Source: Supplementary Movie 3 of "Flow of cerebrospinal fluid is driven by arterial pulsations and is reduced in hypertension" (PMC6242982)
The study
The authors infuse fluorescent microspheres into the CSF of living, anaesthetised mice (male C57BL/6) at the cisterna magna, film them by two-photon microscopy in the perivascular spaces beside surface branches of the middle cerebral artery, and measure their motion by particle tracking alongside vital signs.

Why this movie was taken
It compares imaging at normal blood pressure (top) with high blood pressure (bottom), induced by intravenous angiotensin-II. Red is dextran inside blood vessels; green is 1 µm microspheres (display colours swapped from the original channels). Coloured lines appear to be paths of tracked microspheres; their colour code is not stated. Traces at right, top to bottom: root-mean-square microsphere speed (v_rms), ECG, arterial blood pressure and respiration; the dashed line appears to mark the current time. Acquisition was at 30 Hz. The clocks (min:s) run 06:00.0 to 07:00.1 (top) and 10:00.0 to 11:00.2 (bottom). Scale bars 40 µm.

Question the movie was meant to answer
Does microsphere motion beside the artery differ between normal and high blood pressure, and if so, how?

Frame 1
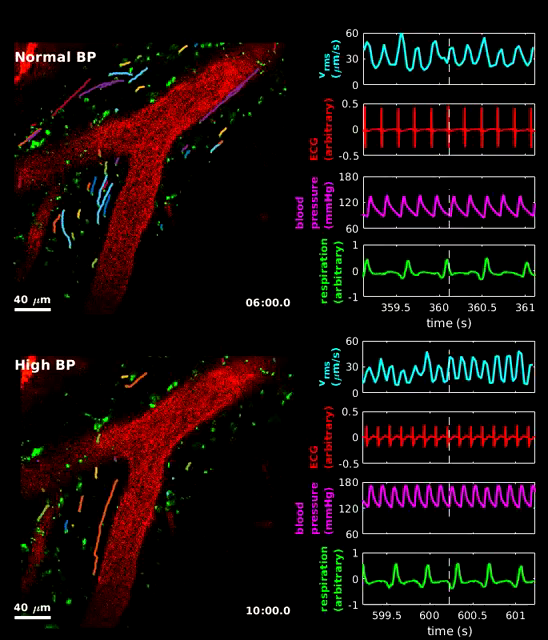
A surface branch of the middle cerebral artery forks here, its lumen filled with dextran. Alongside it runs the perivascular space, a CSF-filled channel bounded on one side by the artery's smooth-muscle wall. The microspheres report fluid motion because they stay outside the lumen, flanking both the trunk and its branches, and many tracks run parallel to the vessel. Each heartbeat sends a pressure wave that stretches the wall; the wall's movement is thought to push the neighbouring CSF back and forth and perhaps drive it onward. Angiotensin-II constricts peripheral arteries and raises pressure, so the experiment tests whether altered wall motion changes that flow.

At normal pressure the animal runs at about 90–135 mmHg and 5 beats per second, and v_rms rises and falls roughly once per beat, between about 17 and 60 µm/s, so the fluid is already coupled to the heart. Under angiotensin-II, pressure is about 120–170 mmHg, the heart beats between 7 and 8 times per second and breathing is somewhat faster. v_rms still pulses with each beat but reaches lower troughs, near 10 µm/s. Heart rate therefore changes along with pressure. Bright, clustered microspheres probably adhere to tissue, and one frame cannot show net transport.

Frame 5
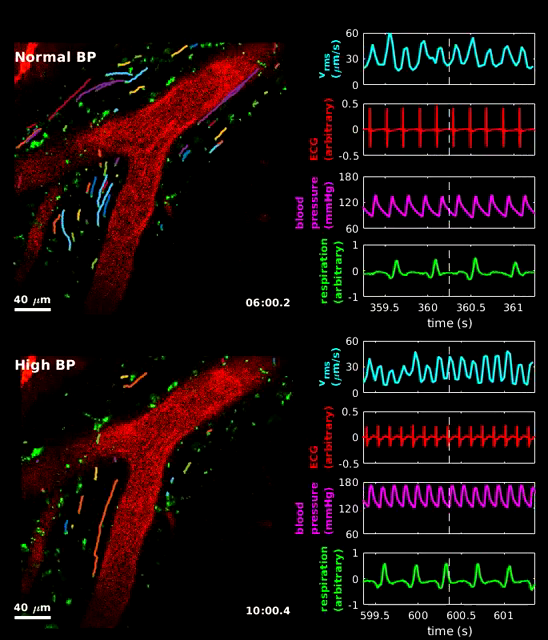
Within a single heartbeat, perivascular fluid speeds up and slows down in step with the cardiac cycle. At normal pressure, the heart fires its R wave at about 360.1 s. v_rms then peaks near 43 µm/s during the pressure upstroke, and by now it has fallen to about 25 µm/s as arterial pressure runs off toward diastole. Under angiotensin-II the faster heart completes a whole cycle in the same time, so the next R wave has just passed, pressure is near its minimum and v_rms is back near 40 µm/s.

This timing fits systolic wall stretch pushing the fluid, although v_rms has no sign and cannot separate forward from backward flow. Under angiotensin-II the mouse also took a breath, without a clear change in the v_rms rhythm, so heartbeat looks like the stronger driver here, though one breath cannot exclude a smaller respiratory contribution. A few normal-pressure tracks lengthen slightly along the artery, as expected for only several micrometres of travel. Wall movement itself is not resolved.

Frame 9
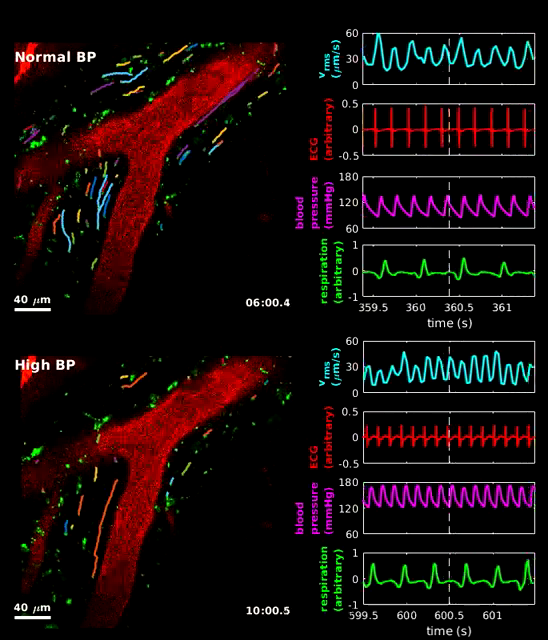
Under normal pressure the artery has just received another pulse, and the neighbouring CSF has already surged and slowed. The R wave falls at about 360.30 s, v_rms peaks near 45 µm/s at about 360.33 s, and arterial pressure crests near 360.37 s. By now v_rms is back near 25 µm/s. Fluid is therefore fastest while pressure is climbing, which again suggests that the rate of wall stretch matters more than peak distension, though the pressure may be recorded away from this branch.

Under angiotensin-II almost exactly one beat has passed since the last frame, so pressure is again starting to rise and v_rms is again near 40 µm/s. Between these peaks it dipped to about 16 µm/s, against about 23 at normal pressure, so the fluid slows more between beats. Most visible tracks scarcely change, as net drift over one beat would be only a few micrometres at most. One long track beside the normal-pressure artery vanishes, probably because tracking ended, not because flow stopped.

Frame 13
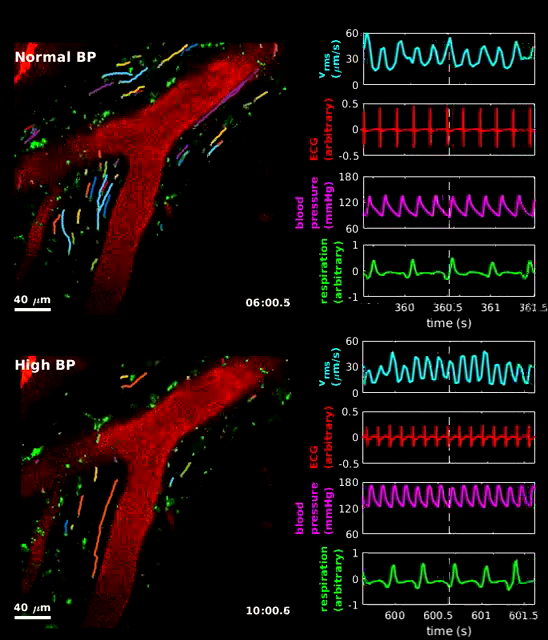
At normal pressure another beat begins, and the perivascular CSF surges with it: the R wave falls at about 360.50 s, and v_rms reaches about 54 µm/s while arterial pressure is still near 90 mmHg, at the foot of its upstroke. This repeats the rule that fluid is fastest around the start of systolic stretch, not at peak pressure. The surge is stronger than the previous one and coincides with a breath, so respiration might add to it. Under angiotensin-II a breath also starts, yet that v_rms peak is slightly lower, about 36 rather than 41 µm/s. Two breaths cannot settle whether breathing adds to the cardiac surge.

Under angiotensin-II about one beat has again passed, with v_rms dipping to roughly 19 µm/s in between, so not every trough is deep. Beside the normal-pressure artery, the longest tracks span roughly 50–80 µm, too far to travel in one beat at these speeds, so they probably show accumulated paths. Fewer tracks are drawn under angiotensin-II, so its v_rms may average fewer microspheres.

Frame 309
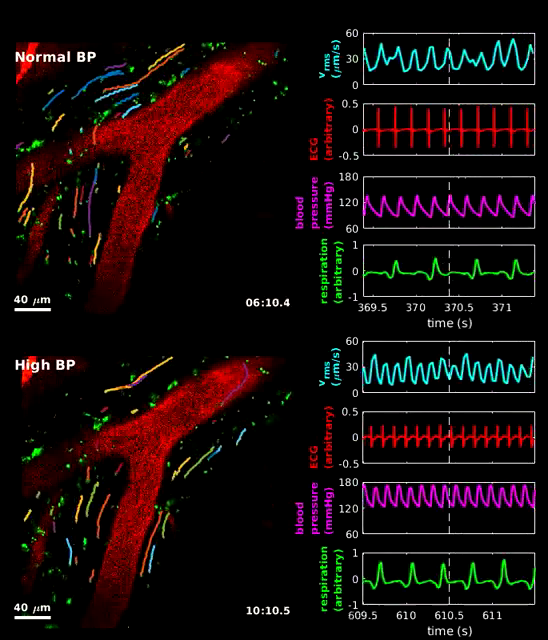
Over roughly 50 normal and nearly 80 hypertensive heartbeats, both states stay steady: pressure still runs near 90–135 and 120–170 mmHg, and perivascular fluid still surges once per beat. Under angiotensin-II both ends of the pulse are lower: a typical trough is about 14 against 20 µm/s and a typical peak about 33 against 43. The number of hypertensive tracks has roughly doubled while troughs stay low, so a shortage of tracked microspheres is a less likely explanation.

Perivascular fluid is carrying microspheres onward, because paths lengthen at one end only. More than nine in ten lengthening paths advance from the trunk toward the two branches, in both states, typically at 14–18 µm/s, or about 2–3 µm per beat. If the trunk is the parent vessel, as its calibre and fork suggest, this is the direction of blood flow, as reported for pial arteries (PMC6833335). Bright clusters hold their positions and recur in both conditions, supporting adhesion.

Breathing adds modestly: surges close to a breath are about 4–5 µm/s taller in both states. Tissue movement with the breath could produce part of this.

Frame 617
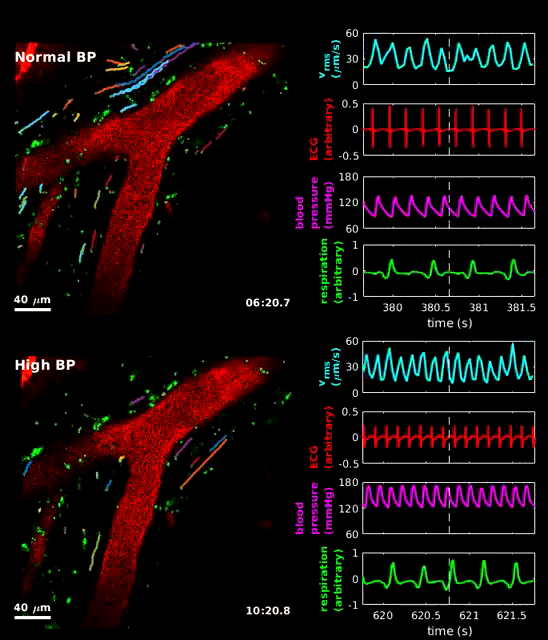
Over another ten seconds, over 50 normal and nearly 80 hypertensive beats, pressure and heart rate hold steady in both states, and perivascular fluid still surges once per beat. Under angiotensin-II the surges around now are stronger, mostly 35–51 µm/s with one near 55, overlapping the normal 41–53 µm/s. Across the whole ten seconds, however, the hypertensive surges still run lower, typically 37 against 43 µm/s, and the troughs remain lower too, typically 16 against 20.

So high pressure lowers the fluid's speed through the whole cycle, in the systolic surge as well as between beats, although single surges can match normal ones. Altered wall motion is a likely cause but is not seen here, and unsigned v_rms cannot show backflow.

Far fewer tracks flank the hypertensive artery this time, so sampling noise could contribute, but its troughs were also lower when more were tracked. In both states nearly all lengthening paths again advance from the trunk toward the branches, so net onward transport continues. The lumen shows no obvious change in width.

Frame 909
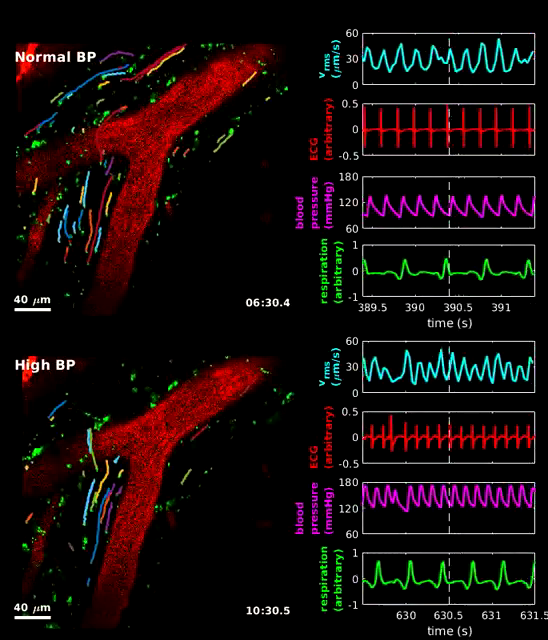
The hypertensive heart has misfired twice in the last few seconds, giving a natural test of what drives the perivascular fluid. At about 626.95 s and again at 629.82 s a tall, early ECG complex, probably a premature ventricular beat, is followed by a pause. The ventricle had little time to fill, so each early beat barely lifts arterial pressure, which then slides to about 112 mmHg. Meanwhile v_rms stays near 9–20 µm/s with no normal surge. It then leaps to about 54 µm/s the first time and 49 the second, as the next effective beat stretches the arterial wall. Breathing continues through both pauses without filling the gap, although a breath overlaps each recovery and may add to it. Fluid motion thus follows the delivered pressure pulse, rather than electrical firing or breathing alone.

Otherwise both states persist. Normal troughs now reach about 15–18 µm/s against roughly 10–18 under angiotensin-II, so the trough difference is narrower than before. Long paths flank a branch in both states and again lengthen away from the trunk, so onward transport continues under high pressure.

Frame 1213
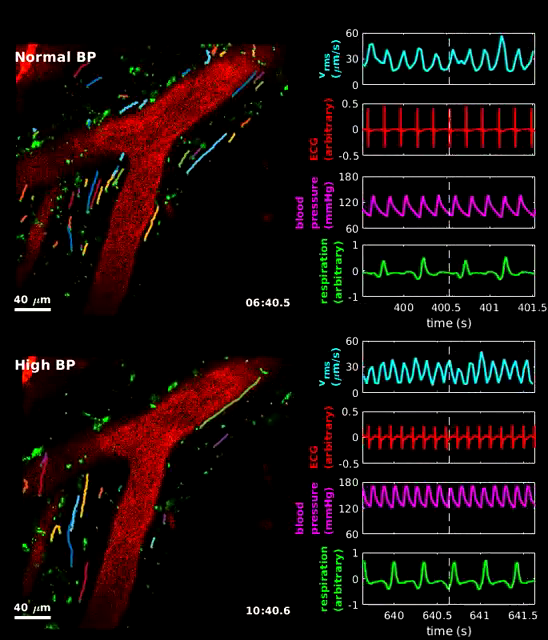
The hypertensive heart is back in steady rhythm, so the misfires were transient: evenly spaced complexes again lift arterial pressure from about 120 to 170 mmHg, and perivascular fluid surges once per beat. The trough gap has widened again, to about 9–12 µm/s against 16–25 at normal pressure. Peaks are lower too, mostly 30–40 against 36–47, and both differences hold across the last ten seconds. Fluid is therefore slower at both ends of the cycle, probably reflecting altered wall motion.

Breathing keeps its modest influence. In these ten seconds surges close to a breath typically reach about 37 µm/s against 32 under high pressure, and 47 against 43 at normal pressure. Single beats scatter widely, so one hypertensive breath accompanies the strongest surge, near 48, and another a weak one, near 28.

One hypertensive path runs roughly 85 µm along the trunk. It has lengthened toward the fork for about 3.6 s, so this microsphere travelled near 20 µm/s, a speed also common at normal pressure. Onward transport therefore persists, and here is not obviously slow. Fewer tracks again flank this artery, so uneven sampling remains a caution.

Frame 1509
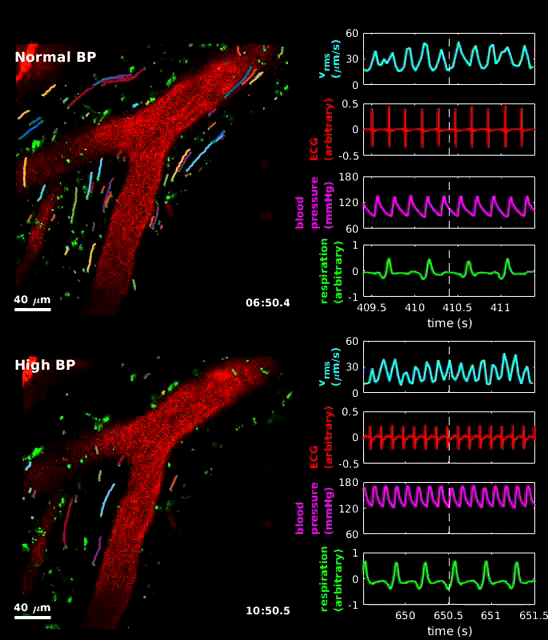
The same two states hold after another ten seconds: pressure stays near 90–135 and 120–170 mmHg, and perivascular fluid still surges once per beat. Troughs remain lower under angiotensin-II, about 9–13 against 16–22 µm/s, and its peaks are again lower, mostly 25–45 against 35–50. A low trough is what one expects if fluid nearly stalls between surges, or passes through zero as it briefly reverses. Either could follow from altered wall motion, and v_rms alone cannot distinguish them.

Surge height varies even though the pressure pulses are regular. One hypertensive beat near 650.0 s reaches only about 24 µm/s, and a normal beat near 409.7 s is weak and split. The phase of breathing explains part of this scatter, since surges close to a breath still run about 3–4 µm/s taller, and changing microsphere samples may explain more.

Paired paths, the longer near 90 µm, follow the same curve past the normal fork. Microspheres are thus probably carried along a shared route, whereas the sparse hypertensive tracks are shorter this time. In both states nearly all lengthening paths still advance toward the branches.

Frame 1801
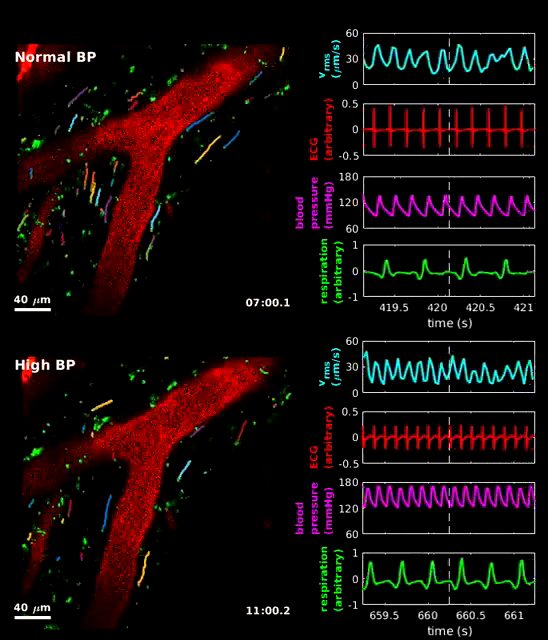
The minute ends as it began in both states: pressure stays near 90–135 and 120–170 mmHg, and arterial pulsation still drives roughly one perivascular surge per beat. Normal troughs now dip to about 13 µm/s but mostly stay near 17–25, against 10–13 under angiotensin-II. The faster hypertensive heart leaves less time between beats, yet the fluid slows further, so a longer pause cannot explain the low troughs. Altered wall motion that weakens flow or allows brief reversal remains the likelier cause, though unsigned v_rms cannot prove backflow.

Surge height again departs from pressure: three hypertensive beats after 660.5 s reach only about 22–31 µm/s, and normal surges near 420.7 s blur together, although both pressure traces stay regular. Changing microsphere samples may contribute.

Just before the end, hypertensive paths of about 50–60 µm lay beside and across a daughter branch, having lengthened away from the trunk. Onward transport had therefore not stopped under high pressure. The paths were gone within half a second, probably because tracking ended.

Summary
The artery's pulse and the CSF beside it act as one coupled system. The heart's pressure wave stretches the wall, which probably moves fluid in the perivascular space and the microspheres it carries. At normal pressure (06:00.0–07:00.1, about 90–135 mmHg, 5.2 beats/s), v_rms surged once per beat, typically to 43 µm/s. It peaked on the pressure upstroke, about 40 ms after the R wave, and fell to about 19 µm/s between beats. Under angiotensin-II (10:00.0–11:00.2, about 120–170 mmHg, 7.6 beats/s), the typical peak was 34 and the typical trough 15 µm/s. Over 90% of lengthening paths advanced from the trunk toward its branches in both states, so transport is onward, probably with the blood.

The main interruptions were two early beats, at about 626.95 and 629.82 s, when a weak pressure pulse left v_rms without its normal surge. Breathing is a smaller influence: surges near a breath were 4–5 µm/s taller in both states. The tissue also shifts about 0.2 µm with each breath, so part of that may be brain movement. Matching stationary bead clusters indicate one mouse filmed before and during hypertension.

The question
The movie answers this partly. Microsphere motion does differ: under high pressure it pulses faster but is slower at both ends of the cycle. Typical peaks and troughs were both lower in every two-second stretch of the minute, although single surges overlapped, as at 06:20.7/10:20.8, and the trough gap narrowed at 06:30.4/10:30.5. Sampling at 30 Hz could clip the faster peaks slightly, but cannot explain lower troughs. Troughs did not depend on how many paths were drawn.

Onward transport persisted. Lengthening paths typically advanced at about 16 µm/s under high pressure and 18 at normal, a difference too small to trust in one vessel. Backward motion within a beat cannot be seen in unsigned v_rms or accumulated paths. In other reports acute hypertension brings backflow and reduced net flow, attributed to altered wall motion (PMC6833335, a review of this group's experiments), and less directional perivascular motion in rats (PMC10981406). Wall motion was not resolved here, and heart rate and breathing also changed.

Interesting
1. Heart rate rose with pressure, whereas the baroreflex usually slows the heart. Breathing also quickened, from about 2.1 to 2.8 per second. Angiotensin-II can reset the reflex, but in people (PMC8147945) and rats (PMC10981406) heart rate then stayed roughly level, so lightening anaesthesia is a good alternative. The change is certain, the cause a guess. Saline-infused time controls, anaesthetic monitoring and pacing could separate them.

2. The hypertensive heart misfired twice within three seconds, with no such beat in the normal minute. Pressure load could provoke ectopic beats. Both events are clear, but two are too few to blame the pressure. The full ECG, and triggered premature beats with directional tracking, would test both arrhythmia and how far one missing pulse stops CSF.

3. Fewer microspheres were tracked under high pressure, about 15 paths per frame against 33. Moving bead signal fell by more than half while stationary bead area rose by about a third. Adhesion or stalling, bead depletion, slower delivery or shifted focus could explain this, so confidence in the cause is low. Fresh bead infusion, time-matched controls and returning to normal pressure would help.

